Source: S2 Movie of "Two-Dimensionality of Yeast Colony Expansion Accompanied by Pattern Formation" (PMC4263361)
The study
The authors grow colonies of budding yeast (Saccharomyces cerevisiae, haploid, Σ1278b background) on agar plates with different agar and sugar concentrations. They compare cells that have a working FLO11 gene, which encodes a cell-surface adhesin, with otherwise isogenic cells that lack it (flo11Δ), and measure the size, outline and surface of the colonies.

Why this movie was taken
It records the earliest stage on the plate for flo11Δ cells; S1 Movie is the matching recording of FLO11 cells. Cells from a dilute liquid culture (OD600 = 0.001) were placed on a plate with 0.5% galactose and 1.0% agar, and filming began immediately afterwards. The liquid culture had the same composition without agar. It is a single greyscale view, apparently transmitted light (the imaging mode is not stated in the available text), with no fluorescent marker mentioned. 157 frames; the frame interval, total duration and scale are not given, and no clock or scale bar is visible in the first and last frames.

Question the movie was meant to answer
How do flo11Δ cells behave on the agar surface during the early period after plating, and at what rate do their microcolonies expand, for comparison with FLO11 cells?

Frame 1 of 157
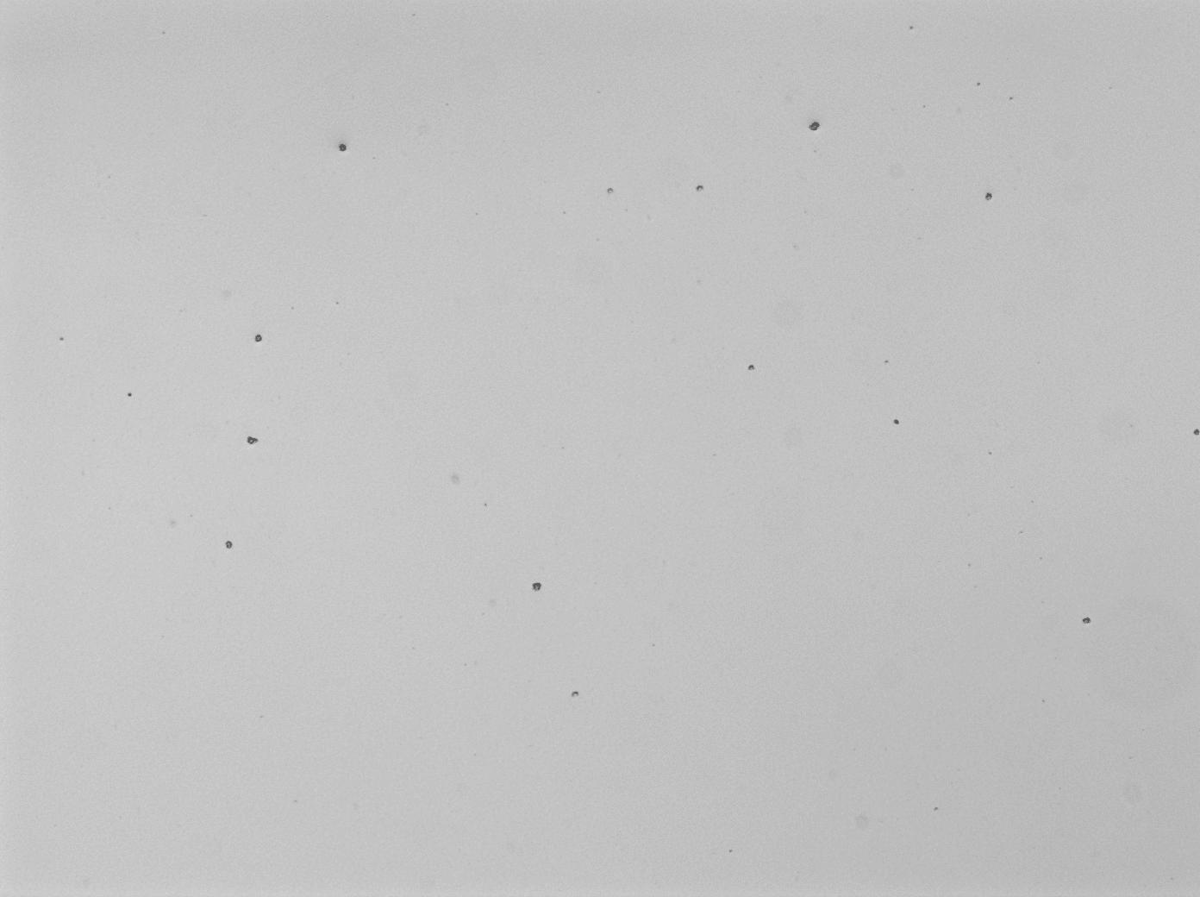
Single yeast cells have just been moved from liquid onto a moist gel, and each is a potential founder of its own colony. Budding yeast cannot swim or crawl, so a microcolony widens only as mothers bud and the daughters push their neighbours outward across the agar. Sugar and water reach the cells from the gel below; while a colony is small, every cell should be well fed and growth can be near exponential. Galactose is taken up by Gal2 and fed into glycolysis by the GAL enzymes. The preculture held the same sugar, so these genes are probably already on, and any lag would more likely reflect adjustment to the surface.

Flo11 is a wall-anchored adhesin that, in Σ1278b, helps cells stick to one another and to agar. Without it, cells are held mainly by incomplete mother–daughter separation and the thin water film, so the movie tests whether they stay put and how fast they spread.

At present, about a dozen isolated dark bodies lie far apart, fitting the dilute inoculum. Most look like single cells or very small groups; one two-lobed body is probably a mother with its bud, suggesting a cell already in cycle. The faintest specks may not be cells. No microcolony has formed yet.

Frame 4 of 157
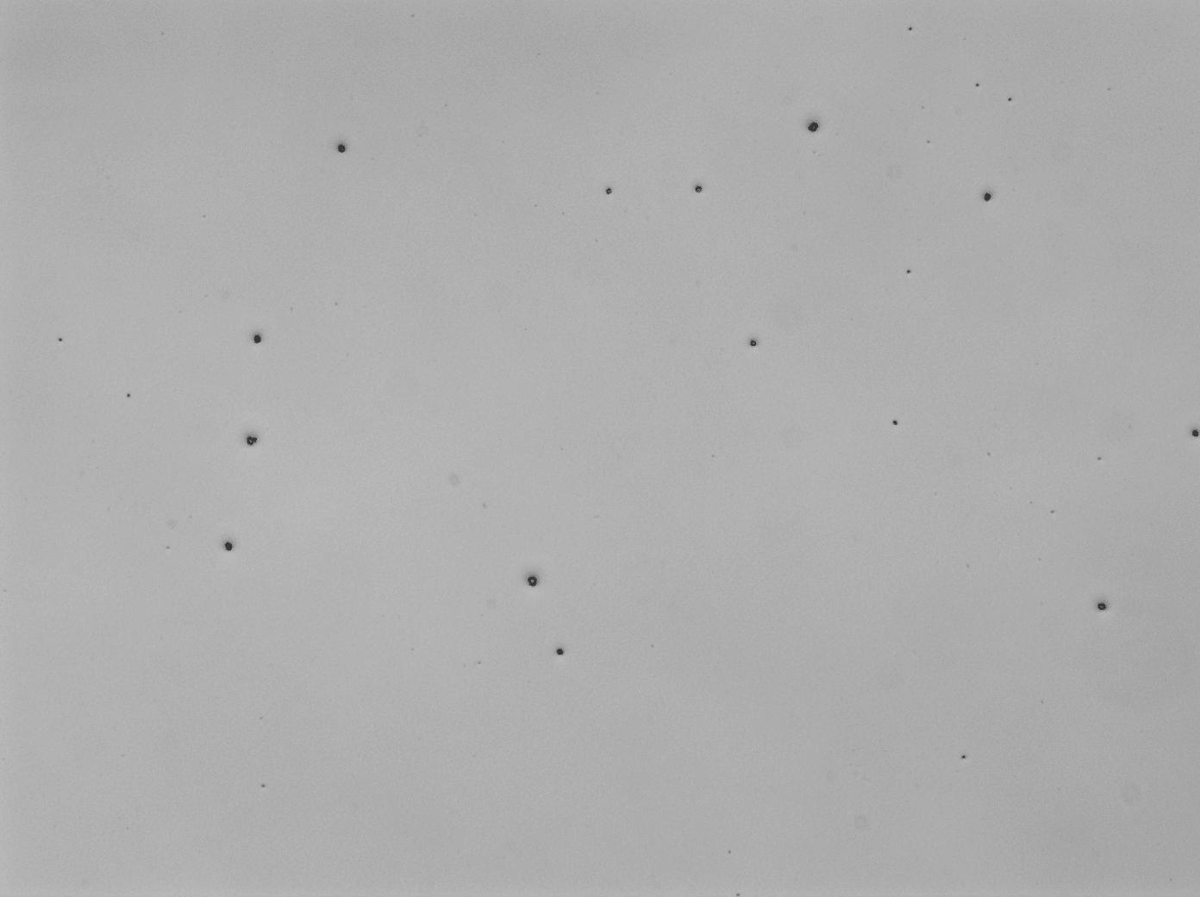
The cells are settling onto the agar, and some are carried along before they come to rest. Between the first two frames several cells in the lower and central part of the field shift by up to several cell diameters, and some tiny specks move further. Most of the others stay put, and after that all the cells hold their positions. Yeast cannot propel themselves, so the probable cause is flow in leftover culture liquid as it soaks into the gel or evaporates. The displaced bodies move in broadly similar, slightly fanning directions, which fits a flow. Cells already pressed against the agar would resist it.

The cells also gain darker rims and soft halos. A thinning film that leaves them standing proud with a small meniscus could do this, though a focus change could too, so it is not evidence of growth. No new buds or clusters are clear. Once settled, flo11Δ cells hold their place over these few frames, so Flo11 is not required for that, and capillary forces may suffice.

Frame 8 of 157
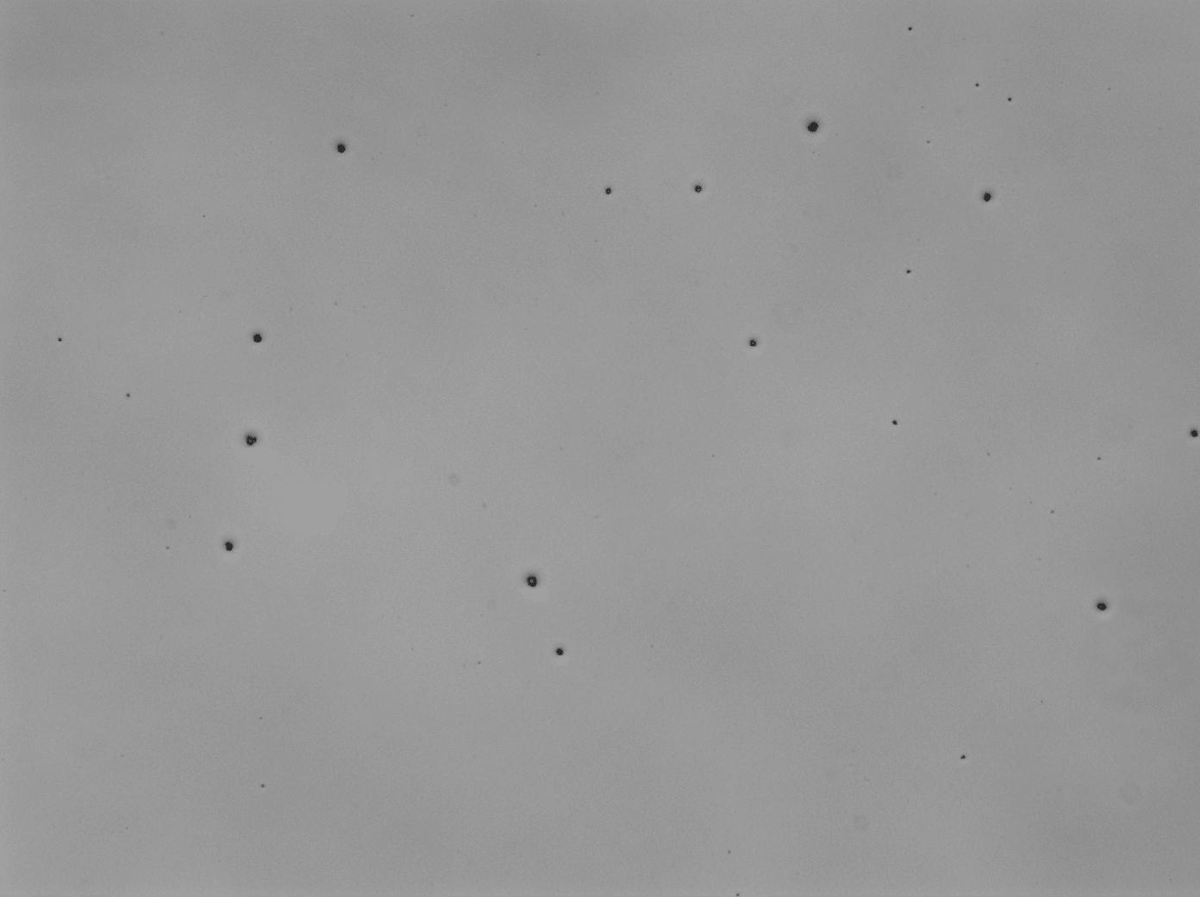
The flo11Δ cells now sit still on the agar and have probably already begun to grow. Most founders' dark footprints enlarge by about 15–20% over these four frames, while one steady speck does not change, so a focus or lighting drift cannot easily explain all of it. No new bud or neighbour can be picked out, as a small bud would be hard to resolve at this magnification. The darkening over the previous few frames was too quick to be biomass, so further thinning of the water film may account for part of the gain.

An early start would fit the preculture: in another study of microcolonies, cells pre-grown in galactose showed only short lags when moved to galactose plates (PMC5217116). The early drift has not resumed, which supports the idea that it came from leftover liquid that has since drained or evaporated. Contact with the gel and the thin water film are probably enough to hold isolated cells without Flo11, at least when nothing pushes on them.

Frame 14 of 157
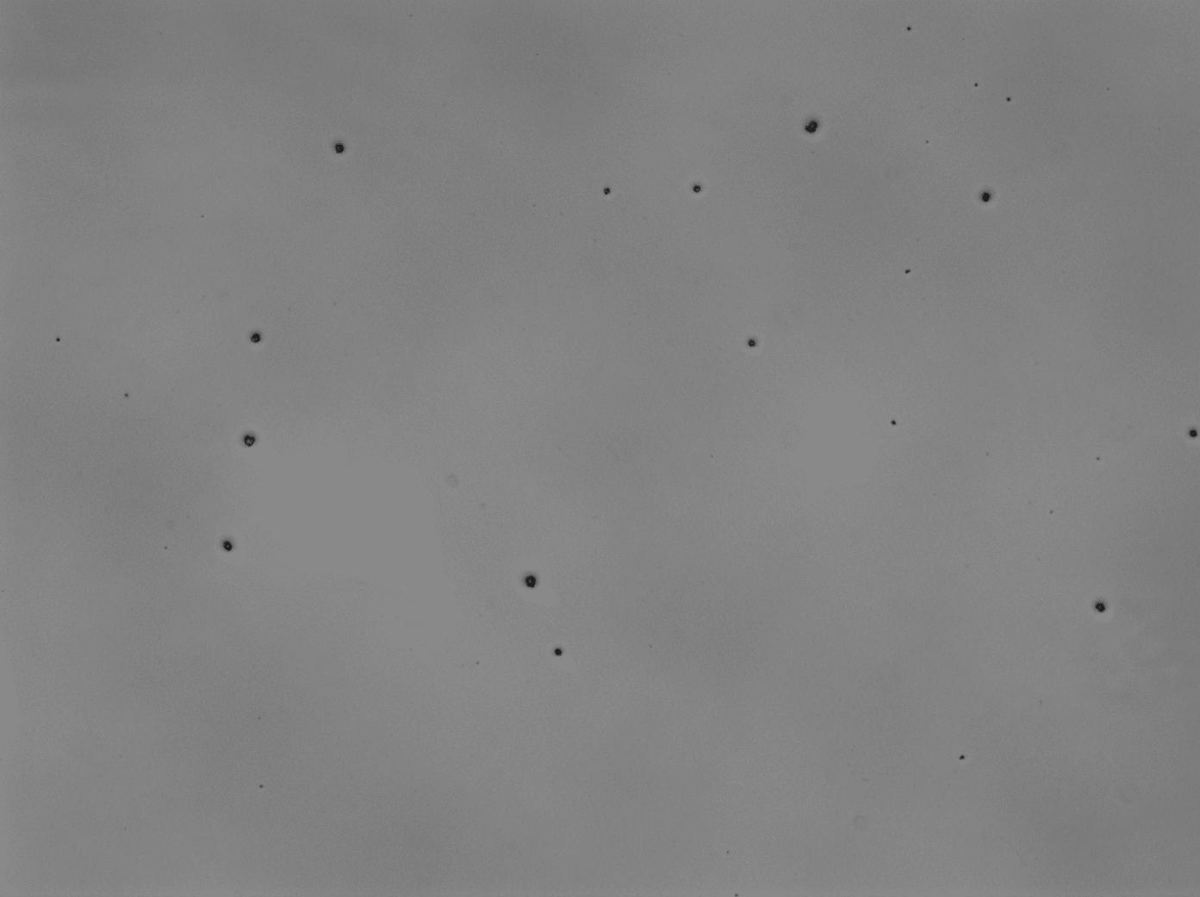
The founders hold their places and most are now growing. Their dark footprints gain another 15–30% over these six frames, while an unchanging speck stays the same, so the gain is unlikely to be a focus or lighting effect. One founder near the upper edge turns from a smooth oval into a two-lobed body, and one toward the lower right becomes more angular, as expected if buds are enlarging on one side.

If these are buds, Cdc42 has directed wall and membrane delivery to one spot on the mother. A few small founders, two in the centre and one beside the lower-centre group, gain only about 10% or less. Their cells could be at a different cell-cycle stage, lagging, or dividing more slowly. No founder has become a clear cluster, and none slides relative to its neighbours, since the whole field shifts together very slightly. The gain is close to what a doubling every 18–20 frames would give, but it is too near the resolution limit for a precise rate.

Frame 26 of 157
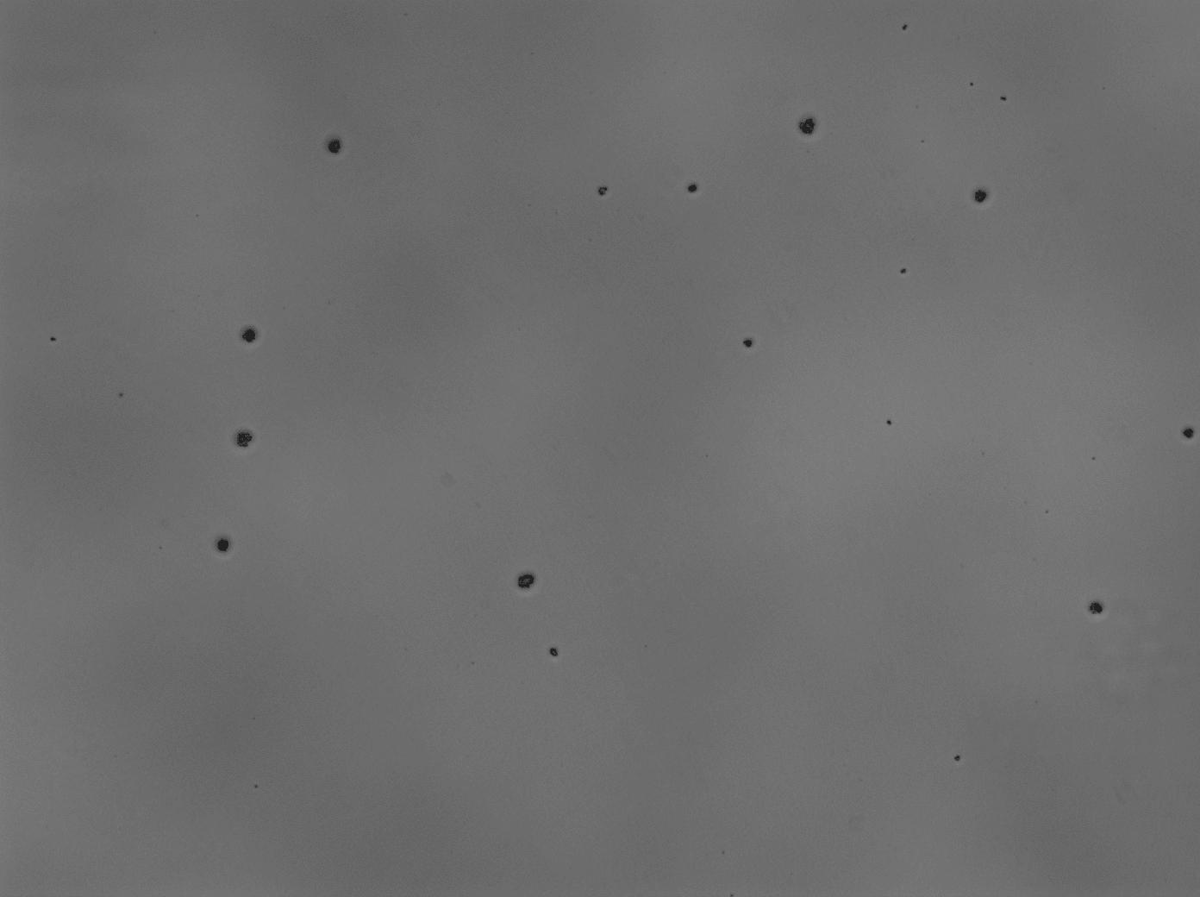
The flo11Δ founders keep growing in place and now show their cells. The larger bodies broaden gradually and become knobbly, and those near the upper edge and in the lower centre now look like tight groups of a few cells, which supports the earlier guess that the new lobes were buds. Their footprints grow about 1.5–1.8-fold in 12 frames, slightly less than one doubling. A steady gain on different sides of different founders fits budding better than a focus change, although the field keeps dimming.

Each daughter stays against its mother and displaces its neighbours only slightly, so the groups remain compact without Flo11. Incomplete septum separation and capillary pull from the water film are probably enough to hold them. Founders keep their spacing, so none is spreading by drift.

Several of the tiniest specks also enlarge, by roughly 1.4–1.5-fold, and one becomes two-lobed, so they are probably small single cells that are dividing too. At least one other speck does not change and may be debris or a dead cell. Two small founders in the centre and one beside the lower-centre group gain clearly less than the rest, an early sign of slower clones or longer lags.

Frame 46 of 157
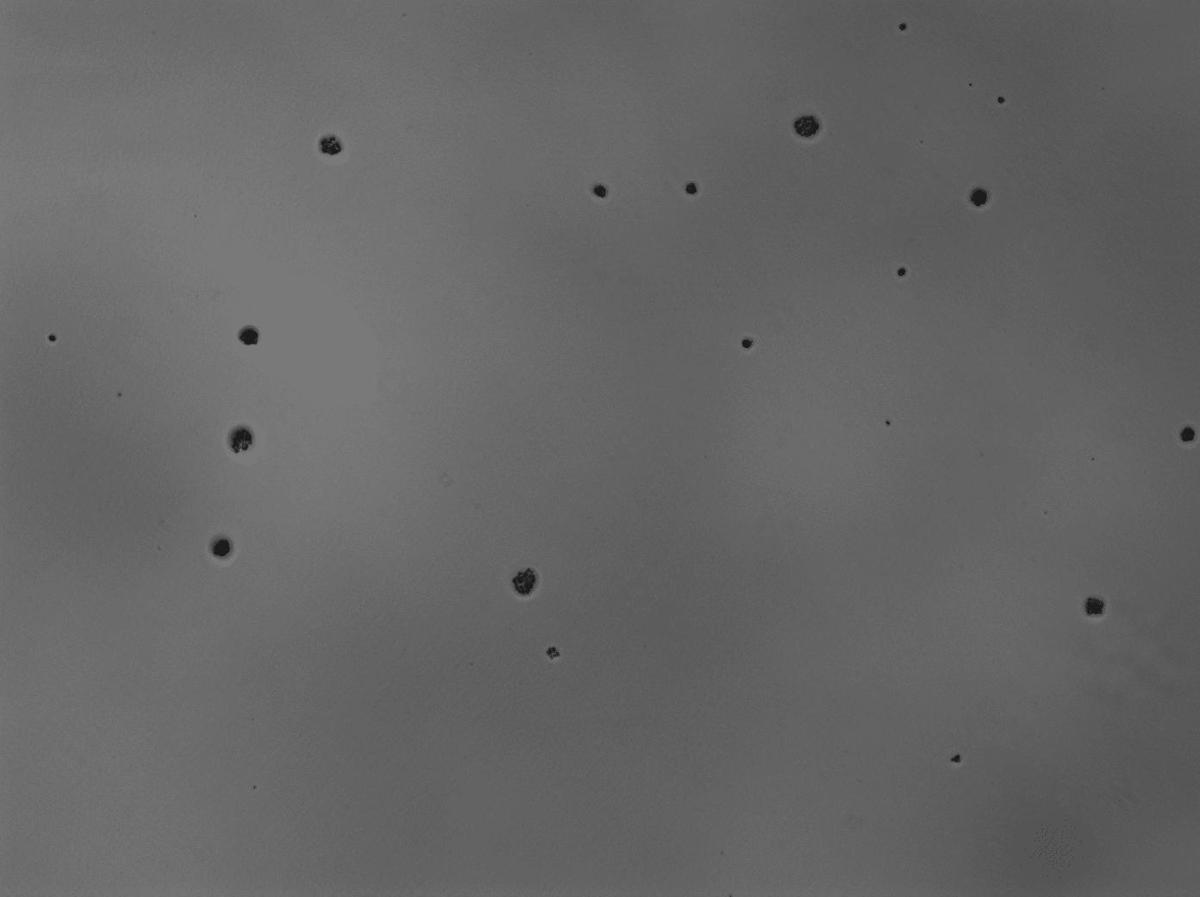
The flo11Δ founders have become true microcolonies, and the larger ones are still dividing in place. The groups near the upper edge, in the lower centre and on the left widen steadily by roughly 1.4–1.5-fold, so their footprints about double. If the cells lie mostly in one layer, that is about one more round of division; any stacking would make footprint an underestimate of cell number.

Cell-sized lobes and small gaps now show within several groups, as expected when daughters bud outward and push neighbours aside. Outlines are knobbly but compact, and no cells visibly break away, so Flo11 is still not needed to keep these small groups together.

The faintest founders keep pace or better: several former specks grow about 2.4–2.8-fold in footprint. Two small central groups and the one beside the lower-centre colony, which began larger, gain only about 1.4–1.7-fold. Size differences therefore reflect not only starting cell number and lag but probably also division rate. A speck or two still do not change. Sugar is not yet visibly limiting growth.

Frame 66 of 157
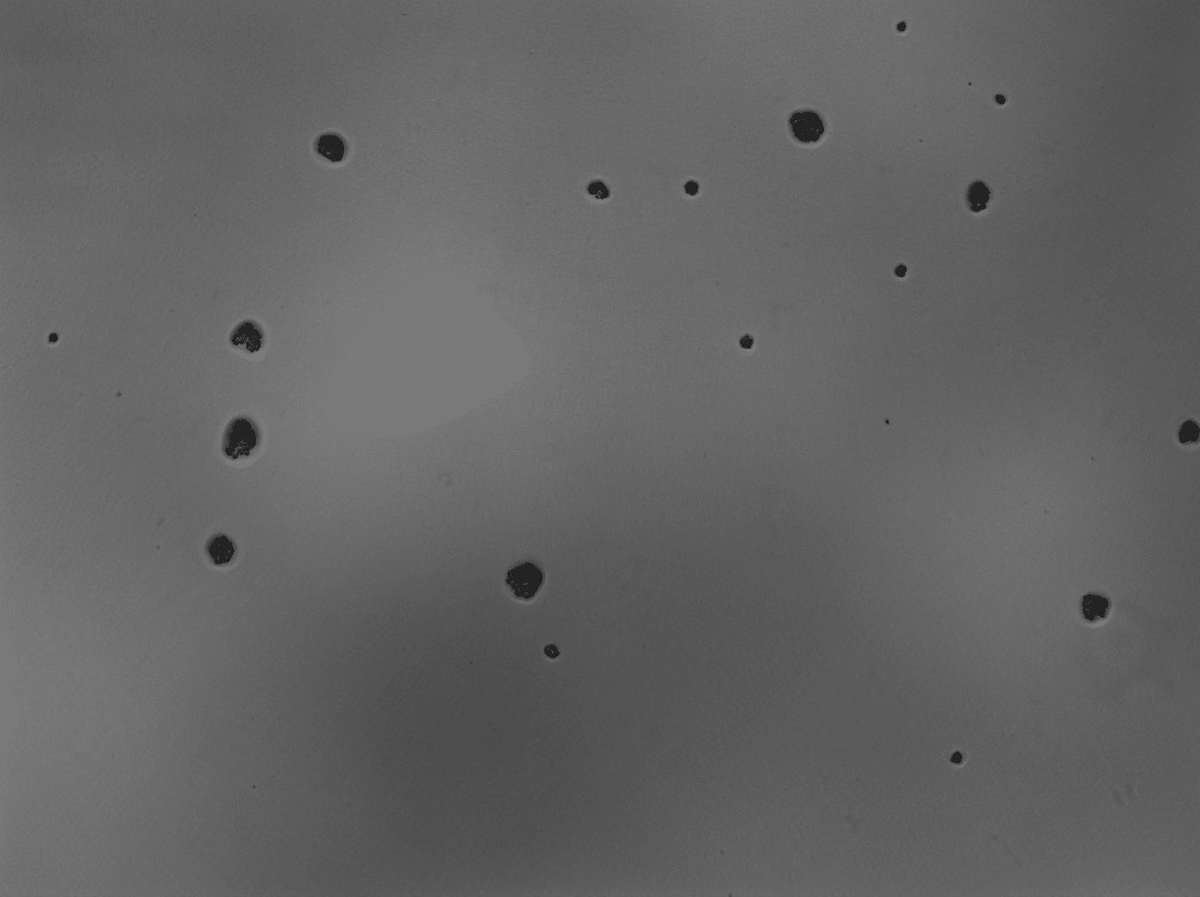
The flo11Δ microcolonies are still growing by division throughout, with no sign yet that crowding or sugar shortage slows them. The largest, near the upper edge, in the lower centre and on the left, widen by about 1.4–1.5-fold, so their footprints again roughly double in 20 frames, as in the preceding 20. That similar fractional gain fits near-exponential growth, with interior as well as rim cells probably still dividing.

Several groups lose many of their internal gaps and become more solid, while the left-hand ones keep patchy gaps along their lower margins. Daughters may be filling spaces or starting a second layer, though contrast changes could contribute, and stacking would hide some of the cell gain.

The upper-right group elongates, as expected if new cells push out unevenly from a small founder group. Smaller groups also enlarge, but unequally even between close neighbours, which favours different lags or division rates over local food supply. All hold their places without visible shedding; a few specks remain unchanged.

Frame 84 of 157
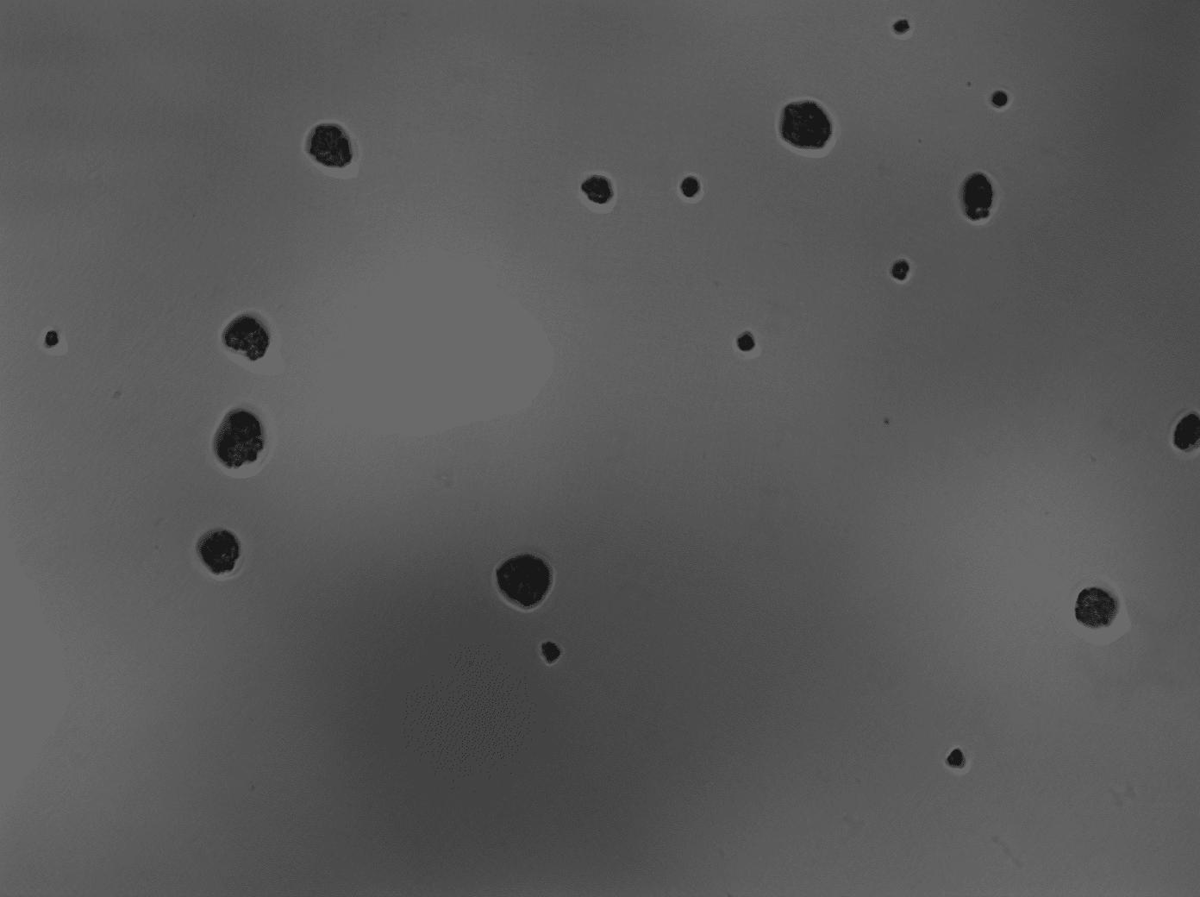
The flo11Δ microcolonies slightly more than double in footprint over these 18 frames, a doubling in about 16–17 frames, so division keeps to its earlier pace or a little faster. The largest groups, near the upper edge and in the lower centre, widen about 1.4–1.5-fold, as do the mid-sized upper-left and lower-right ones. Because the fractional gain does not fall as groups get bigger, their edges advance faster in absolute terms. That fits cells dividing throughout and pushing outward, rather than a growing rim alone.

The lower-right group first shows gaps and a notch along its lower margin, then rounds up as cells fill them, probably through local budding and capillary pull. The left-hand group keeps its notch and the upper-right one stays elongated, so rearrangement is limited. Smaller groups also enlarge, and a few specks do not.

Pale margins around several colonies broaden, most clearly at lower right. This could be a larger water meniscus around taller colonies, though optics or compression could contribute. No cells visibly leave.

